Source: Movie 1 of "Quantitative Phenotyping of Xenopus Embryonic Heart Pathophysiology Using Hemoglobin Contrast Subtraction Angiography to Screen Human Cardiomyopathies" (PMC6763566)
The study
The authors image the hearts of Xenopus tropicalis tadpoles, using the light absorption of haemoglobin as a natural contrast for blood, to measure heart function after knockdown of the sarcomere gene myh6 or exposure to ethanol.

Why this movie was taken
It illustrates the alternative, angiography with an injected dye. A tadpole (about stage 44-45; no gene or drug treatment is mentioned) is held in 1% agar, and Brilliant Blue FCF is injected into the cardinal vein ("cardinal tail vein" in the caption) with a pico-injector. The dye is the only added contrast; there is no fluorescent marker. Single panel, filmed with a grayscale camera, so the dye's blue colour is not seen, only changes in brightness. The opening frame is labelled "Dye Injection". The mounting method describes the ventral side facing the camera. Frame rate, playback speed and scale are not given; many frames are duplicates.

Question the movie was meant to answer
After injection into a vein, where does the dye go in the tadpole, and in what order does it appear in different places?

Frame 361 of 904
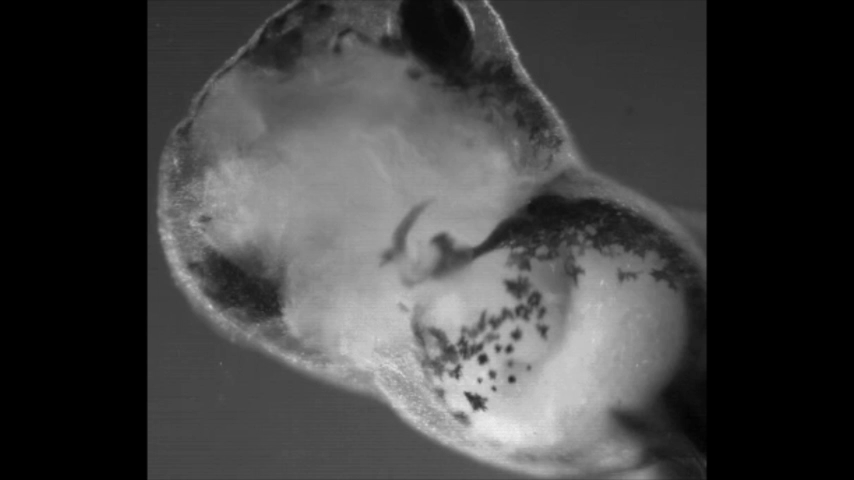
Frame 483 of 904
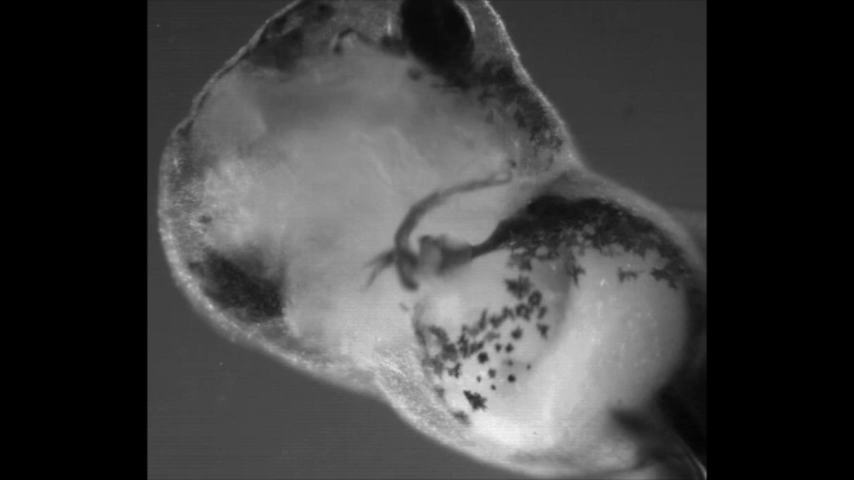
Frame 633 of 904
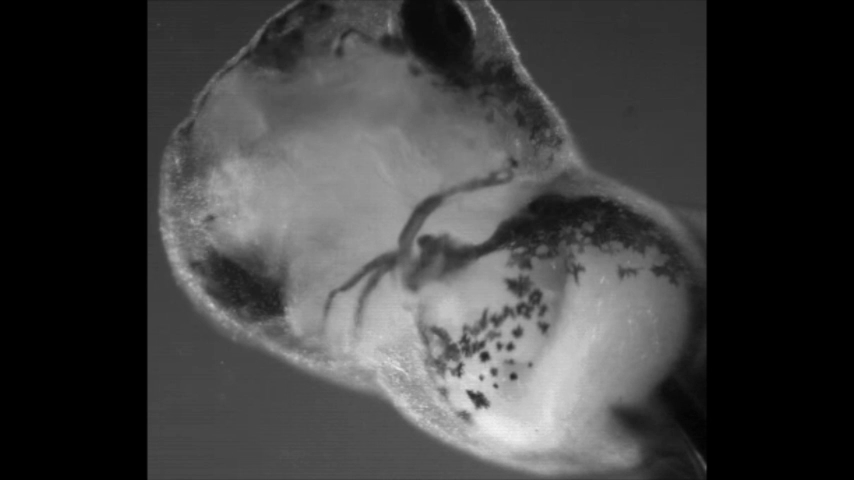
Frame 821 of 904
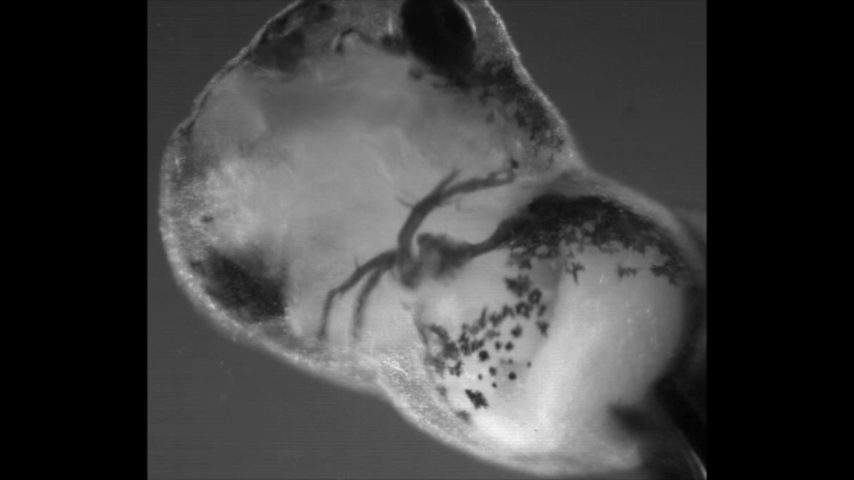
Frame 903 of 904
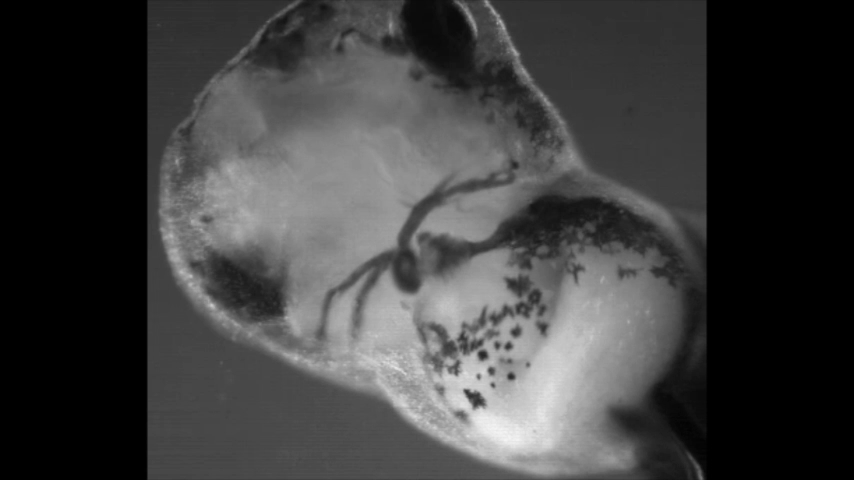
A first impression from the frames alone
The heart slows in a step to a new steady rhythm while conduction from ventricle to outflow tract keeps its timing. Dyed blood enters the ventricle abruptly near frames 253, 337, 421, 523, 637, 751 and 863, as the sharp blocks in the kymograph show. The intervals are 84, 84, 102, 114, 114 and 112, so the rhythm is steady, changes within about two beats, then is steady again. A smooth decline, as expected from cooling or general failure, would look different. The outflow tract still follows the ventricle by 20 to 24 frames, so the added time lies in the pause before the next filling. This points to the pacemaker or venous filling rather than slower conduction or contraction. The change follows the ejection that carries dye far along the large arch (about 395 to 415). A reflex or direct response to stretch, pressure, dilution or dye is therefore possible, but one animal gives only a coincidence. If injection itself slows the heart, dye angiography would bias the rate it is meant to measure.

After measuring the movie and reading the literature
Tadpole heartbeat slows during a dye-injection movie
In one tadpole (1 of 1) filmed during dye injection into a vein, the gap between heartbeats grew by about a third over roughly three beats, mostly by a longer rest between beats; the film cannot show whether dye, injection, movement, injury or spontaneous drift caused it.

The cause of this slowing could not be tested: there is one animal, no saline or needle-only control, and no usable rhythm before the dye. What follows is a description of 1 of 1 injected tadpole, over seven beats.

The dye makes each heartbeat visible: it leaves the atrium, fills the ventricle in a few frames, then passes into the outflow tract and arches. Measured with 200 box placements per chamber, ventricular filling recurs after 82, 84, 102, 114, 116 and 110 frames; the outflow tract, scored separately, after 84, 84, 100, 112, 116 and 112. The beats do spread apart, by about a third.

The film was not slowed. A faint flicker of 10 frames keeps the same period and phase from start to end and scales with brightness as lamp or exposure flicker would. The heart supplies a second clock: outflow filling follows ventricular filling by 22-26 frames in fast and slow beats alike. About three quarters of the added time is in the pause before the next filling, which grows from 18-28 frames to 42-55. The outflow tract also stays dark about 9 frames longer, so the stroke is not wholly unchanged. Dye movement is not an electrical recording, so "conduction" is inference.

"A step to a new steady rhythm" says more than two short, one intermediate and three long intervals allow. A quick levelling drift fits equally well. Undyed beats could not be recovered, so 84 frames may be the resting rhythm or a temporarily raised one.

The animal also moves. Skin near the heart swings by up to 8 pixels before frame 255, is quiet, then swings at 407, 491 and from 590 to 765. This is a possible trigger the first reader did not list, but the slow rhythm persists through the quiet frames 770-840, and short intervals followed the largest movement. Dye had entered the arches by 313-317, a beat before the ejection proposed as trigger.

In the authors' Movie 2, with no injection described, five intervals stay within 89.7-90.2 frames. That is one other animal on another camera.

In the passages read the paper reports no slowing; it says injection is fatal. Other workers inject tracer into anaesthetised tadpole hearts daily, so harm is not inevitable. The nearest rate paper opened gives 170 beats per minute at stage 46 and a lasting drug-induced fall to 131. What is left is a real but unexplained slowing in one animal, of modest interest.

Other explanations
Is the slowing real?
1. Playback speed or a splice changes after frame 421: about 3%. Against: flicker period and phase constant, ventricle-to-outflow delay unstretched.
2. Misread chambers: about 2%. Atrium and outflow tract overlap in this view, but two separate sites give the same intervals.

If real, shares of cause (add up to 100%):
3. Reflex or direct effect of pressure, stretch, dilution or dye: about 22%. No trigger is supported; dye enters the arches near 313-317, one beat before the 395-415 ejection the first reader named.
4. Body movement or struggling: about 20%. Skin near the heart swings up to 8 px before frame 255, is nearly still to about 390, then swings at 407, 491 and repeatedly from 590 to 765. For: it returns just before the first long interval. Against: short intervals follow the largest movement, the long interval persists through quiet frames 770-840, and there is no clear relation over six intervals.
5. Injury, hypoxia or progressive failure: about 18%. For: method said to be fatal. Against: intervals level off; 7 of 7 beats still fill the outflow tract.
6. Spontaneous drift, or return to a resting rate after an initial speeding-up: about 40%. No baseline, so not excluded. Movie 2 is steady but is one other animal over five intervals.

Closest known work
PMC6763566 (opened): same movie; says injection is fatal; does not report rate in the passages read. What is left as new is only the beat-by-beat lengthening in this one animal.
PMC4836076 (opened), nearest on rate: Xenopus laevis stage 46, 170 bpm in controls and 131 bpm after early ketamine. Similar stage and size of difference; differs in being a lasting between-group drug effect, not a change within a few beats.
PMC5548361 (opened): 200-500 nl dextran injected into the heart of anaesthetised tadpoles in small pulses, repeated daily. Same kind of tracer loading, with survival, which counts against injection always harming; no heart-rate record in the passages read.
Searches returned no report of this event, but covered only open PMC titles and abstracts; a last search on stretch and heart rate was refused. Reflex slowing to pressure or fear in mammals was seen as abstracts, not opened (PMC2842957, PMC4923232).

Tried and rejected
Recovering pre-dye beats (frames 1-250) with flicker removed and motion regressed: dominated by body movement, no consistent rhythm. The method was not shown to detect a known beat, so this is no evidence either way. Single-box half-fall timing of the ventricle gave scattered early intervals (79.5, 87.6), replaced by 200 boxes with steepest fall. Turning the flicker into a frame rate: several camera rates fit, so no beats per minute are claimed for Movie 1. Coupling of interval to movement size: no clear relation over six intervals. First Movie 2 script ran out of memory, rerun smaller.

